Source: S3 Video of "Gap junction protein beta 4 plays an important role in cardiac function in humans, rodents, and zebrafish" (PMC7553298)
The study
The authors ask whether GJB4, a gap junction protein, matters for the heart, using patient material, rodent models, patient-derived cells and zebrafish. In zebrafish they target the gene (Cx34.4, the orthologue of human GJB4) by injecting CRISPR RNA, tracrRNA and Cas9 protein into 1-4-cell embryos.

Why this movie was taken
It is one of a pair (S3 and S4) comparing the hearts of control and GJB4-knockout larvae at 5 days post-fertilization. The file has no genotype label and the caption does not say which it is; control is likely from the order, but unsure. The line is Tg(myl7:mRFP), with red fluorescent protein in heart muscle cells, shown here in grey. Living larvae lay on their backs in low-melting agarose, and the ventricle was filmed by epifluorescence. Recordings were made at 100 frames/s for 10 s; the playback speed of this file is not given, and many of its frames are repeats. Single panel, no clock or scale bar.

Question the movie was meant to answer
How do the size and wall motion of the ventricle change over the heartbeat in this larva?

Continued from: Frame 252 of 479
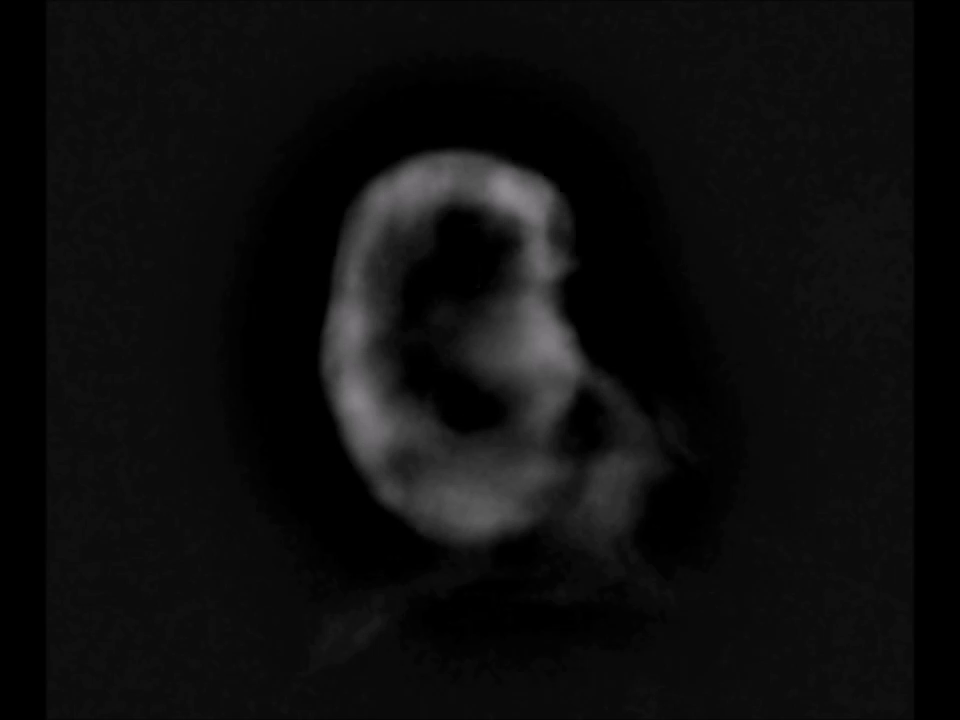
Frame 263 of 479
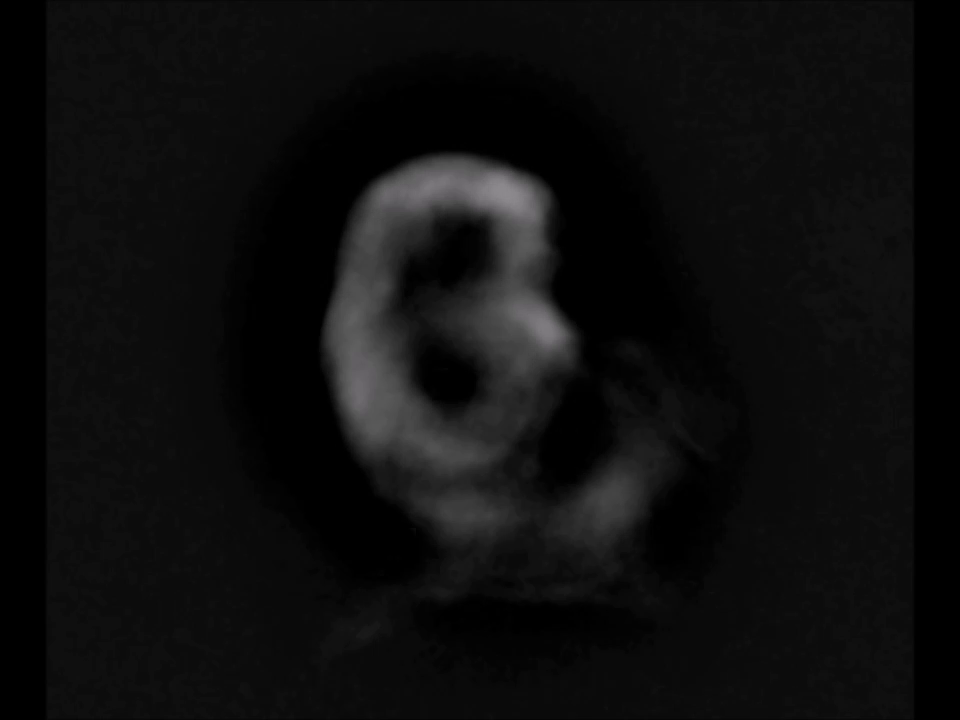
The ventricle has passed through an unseen contraction since it was full and is probably already being refilled. Its lumen is about 40% smaller than at the last note, its outer wall is thicker, as expected of shortened cardiomyocytes that keep their volume, and the inner bulge spans most of the cavity, leaving a murky far pocket and a small, round one near the atrium. Muscle closes around that pocket like a ring, so circumferential narrowing probably adds to the shortening.

Beyond the ring, a dim band marks where this end of the ventricle lies when full. It is probably the same wall caught moving outward within the exposure, with deeper atrial muscle adding some light. The far end and outer curvature have barely moved.

The atrial cavity is wide, but its muscle is thick and bright, unlike the thin bands around the taut triangle of frame 208. The atrium has therefore probably filled and begun to contract. If so, thick hazy muscle marks atrial contraction, and thin straight bands mark filling. A ventricle beginning to contract could also blur its wall this way, so the direction is likely but not certain.

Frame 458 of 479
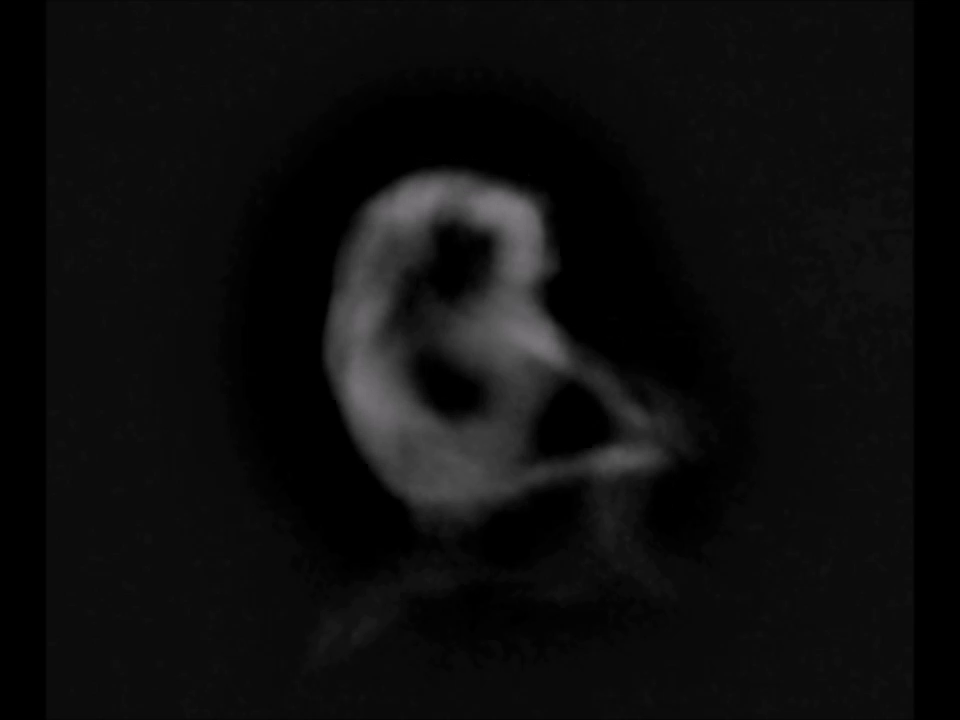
The ventricle runs through many more beats and is now probably late in contraction, with the atrium partly refilled. The interval covers every state seen before: full with a small atrium, small and thick-walled beside a wide atrium, and the stages between. At its smallest the lumen and length match the earlier contractions within a few percent, and at its fullest the lumen comes close to its earlier size, so neither contraction nor filling shows an obvious decline.

Now the atrium is a small triangle between thin, taut, dim bands. The ventricle's far end lies nearer the atrium and its atrial end reaches outward, so the chamber is about 10% longer than at its smallest. Its outer wall is thick, and the inner bulge still separates much of the lumen. Matching earlier states, this again looks like a ventricle drawing in from its far end while the atrium is being stretched, although atrial shortening pulling on a relaxing ventricle would look similar.

The pictures recur in a nearly constant rhythm, as expected of a steady beat, with no dropped or isolated beats evident at this sparse sampling. Without a labelled comparison heart, this neither reveals genotype nor establishes normal ejection.

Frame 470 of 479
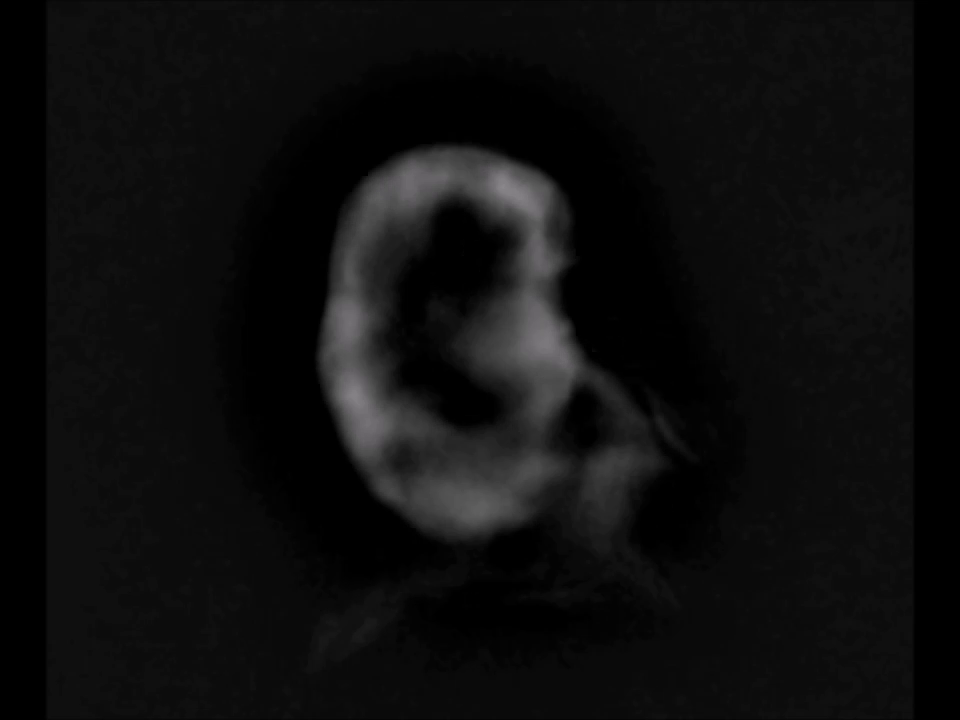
The ventricle is full again, as the atrium finishes emptying and blood presumably stretches the relaxed ventricular muscle. Compared with the last note it is about 15% longer and, in its far half, about 15% wider; its lumen is nearly doubled, and its two pockets have joined into one broad cavity along a thinner, patchier outer wall. A small dark recess has opened within the muscle near the atrium, perhaps a space between trabeculae that closes during contraction.

The far end lies farther from the atrium again, and the opposite end pushes outward. The inner-curvature muscle, previously drawn out toward the atrium, is now rounder, and the taut lower atrial band has become broader, hazier muscle around a much smaller cavity, as expected at the end of atrial contraction.

Because the last state was probably late contraction, this is not one smooth filling step: the end of that contraction and the following filling must have passed unseen between the two pictures. The full size closely matches frame 252, so the ventricle still fills to the same extent late in the recording. Genotype cannot be inferred.

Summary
The atrium and ventricle work as alternating pumps: the atrium fills while the ventricle contracts, then empties into the relaxed ventricle. Blood and valves are unseen; mRFP shows only the muscle. The file holds just 44 distinct pictures, each probably about three quarters of a beat after the last, so played order is not order within a beat and neighbouring pictures can seem to run backwards. All 44 fall on one closed loop with nearly constant rhythm. The ventricle is fullest near frames 1, 252 and 470 beside a small, thick-walled atrium. It is probably beginning to contract near 164, mid-way near 55 and 241, late near 153 and 458, and smallest near 121 and 208 beside a wide atrium. Frames 12, 197 and 263 are probably rapid early refilling and 88 late refilling. Similar extremes recur to the end.

This direction is likely, not certain. Atrial muscle then thickens as its cavity empties and thins as it fills. In the companion movie, a thin-walled cavity at the ventricle's far end, probably the outflow tract, widens as that ventricle contracts, and both hearts then move in the same sequence. Other zebrafish work, at 3 days, found steady, slow flow in systole and rapid filling [PMC8284633].

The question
The movie answers much of this. From fullest to smallest, the ventricle shortens by about 20–22%, narrows by about 15% in its far half and 7% at mid-length, and loses about 60% of its projected lumen, while the outer wall becomes about 40% thicker. The atrial end moves most (about 18% of the full length), the far end less (about 8%) and the outer curvature about 2%. Repeated states suggest consistent beats. Lack of a scale bar, tilt and blur prevent true volume or ejection fraction. If the pictures span no more than the stated 10 s, this order implies at least about 3.7 beats per second; the reverse would need about 6, which is less plausible. The companion heart shortens by about 17%, but its genotype is also unlabelled and its tilt differs, so GJB4's effect cannot be judged.

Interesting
1. Filling looks much faster than emptying. The atrial cavity falls to about a third within roughly one seventh of a beat but takes about two thirds of a beat to enlarge, and the ventricular wall is blurred by movement in frames 197 and 263. This suggests a brief atrial push. Confidence is moderate, since it rests on the inferred direction. The original 100-frame-per-second recording would settle it.

2. The far end draws inward before the atrial end finishes withdrawing (frames 55, 241, 153 and 458, then 208 and 121), and returns first. Sequential activation or filling of the outflow tract could cause this; so could pull from the atrium if the direction is wrong. Confidence is moderate for the sequence, low for its cause. Calcium or voltage mapping with and without the Cx34.4 gene would test it.

3. The outer curvature stays nearly still while both ends travel. This could reflect anchoring, viewing angle or regional differences in muscle shortening. Confidence is high for the projected motion, low for the cause. Light-sheet tracking of labelled cardiomyocytes would separate local strain from displacement.

